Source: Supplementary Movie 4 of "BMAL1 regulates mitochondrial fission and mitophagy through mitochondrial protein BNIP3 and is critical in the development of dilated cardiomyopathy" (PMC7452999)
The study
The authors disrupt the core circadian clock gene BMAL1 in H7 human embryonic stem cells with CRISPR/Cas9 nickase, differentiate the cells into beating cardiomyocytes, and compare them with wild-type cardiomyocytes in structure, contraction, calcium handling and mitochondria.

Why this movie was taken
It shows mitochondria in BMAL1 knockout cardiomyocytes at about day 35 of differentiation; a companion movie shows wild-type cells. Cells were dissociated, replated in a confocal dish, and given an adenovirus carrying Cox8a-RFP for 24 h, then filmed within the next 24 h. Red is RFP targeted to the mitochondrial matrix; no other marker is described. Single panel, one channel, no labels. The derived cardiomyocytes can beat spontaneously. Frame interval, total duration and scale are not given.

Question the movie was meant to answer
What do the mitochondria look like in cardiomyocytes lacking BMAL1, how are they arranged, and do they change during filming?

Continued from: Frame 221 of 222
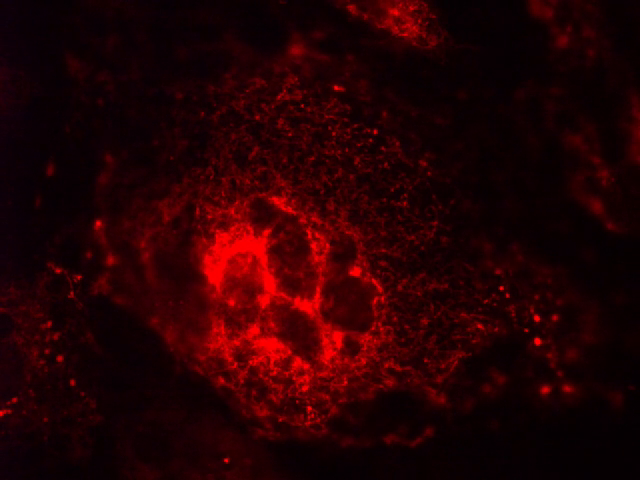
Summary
This cardiomyocyte lacks BMAL1, and Cox8a-RFP, imported into the matrix, outlines its mitochondria. Heart cells generally depend on mitochondria to fuel myosin and calcium pumps, and maintain them through transport, fusion, fission and mitophagy. At frame 1, mitochondria crowd around and between several rounded compartments that exclude the marker, while short curved threads and dots fill the thinner cytoplasm. At frames 73, 126, 165 and 221, the same strands, threads and compact bodies keep their shapes and neighbours.

I saw no clear fusion, fission, directed transport, swelling or fragmentation. The cell is not mechanically still: at frames 4, 78 and 156 its thin cytoplasm is pulled outward in one step and recoils more slowly, over roughly 10 to 20 frames. The neighbour's edge moves by about 4 to 7% of a compartment's width, this cell's upper periphery by about 1 to 3%, and its centre by less than 1%. The pulls share one direction and come 74 and 78 frames apart, so rhythmic beating in or beyond the neighbour very probably stretches this cell passively; its own contraction is not evident. The signal falls by about 4% over the movie, probably from slow bleaching with small imaging fluctuations. Without a frame interval, these times cannot be converted to seconds.

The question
The movie answers it partly. In this cell, the mitochondria are short threads and dots, dense around the compartments and looser outward, without the clear rows found between myofibrils in adult muscle; frames 73 and 126 show this well. Comparing frames 1, 73, 126, 165 and 221 shows that the arrangement does not visibly change during filming apart from the brief elastic pulls. The authors' caption says knockout cells show less fission than wild type, but this movie cannot show that alone. In the companion wild-type movie, the mitochondria also crowd around nuclei and their network is just as unchanged between beats, so stillness on this time scale is not specific to BMAL1 loss. Rapid events between frames, or exchange of matrix protein without a shape change, could be missed, and the dense centre is saturated. More cells of both genotypes and a time scale are needed. The movie does not measure respiration or membrane potential.

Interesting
1. Several compartments of unequal size cluster in the cell centre throughout, whereas the clearest wild-type cells in the companion movie show one each. They could mean multinucleation, a lobed nucleus or vacuoles. I am confident they persist, but unsure what they are. A DNA dye with lamin, plasma-membrane and lysosomal markers, scored in both genotypes, would tell.

2. Compact bright bodies beside the outermost compartment and near the cell edges neither join threads nor break up. They could be rounded mitochondria, clusters or mitochondria held in lysosomes, hinting at altered turnover. This is speculative; mt-Keima with LAMP1 labelling, with and without bafilomycin, would test delivery to lysosomes and its clearance.

3. The pulls come 74 and 78 frames apart here, but most beats in the wild-type movie are about 45 frames apart. If both were filmed and replayed at the same rate, this knockout field beats more slowly, which fits the reduced beating frequency the authors describe for another knockout movie. I am confident of the pulls, but not of a genotype effect from one field each. Timed calcium and bright-field imaging of many fields of both genotypes would test the rate and show which cell contracts.

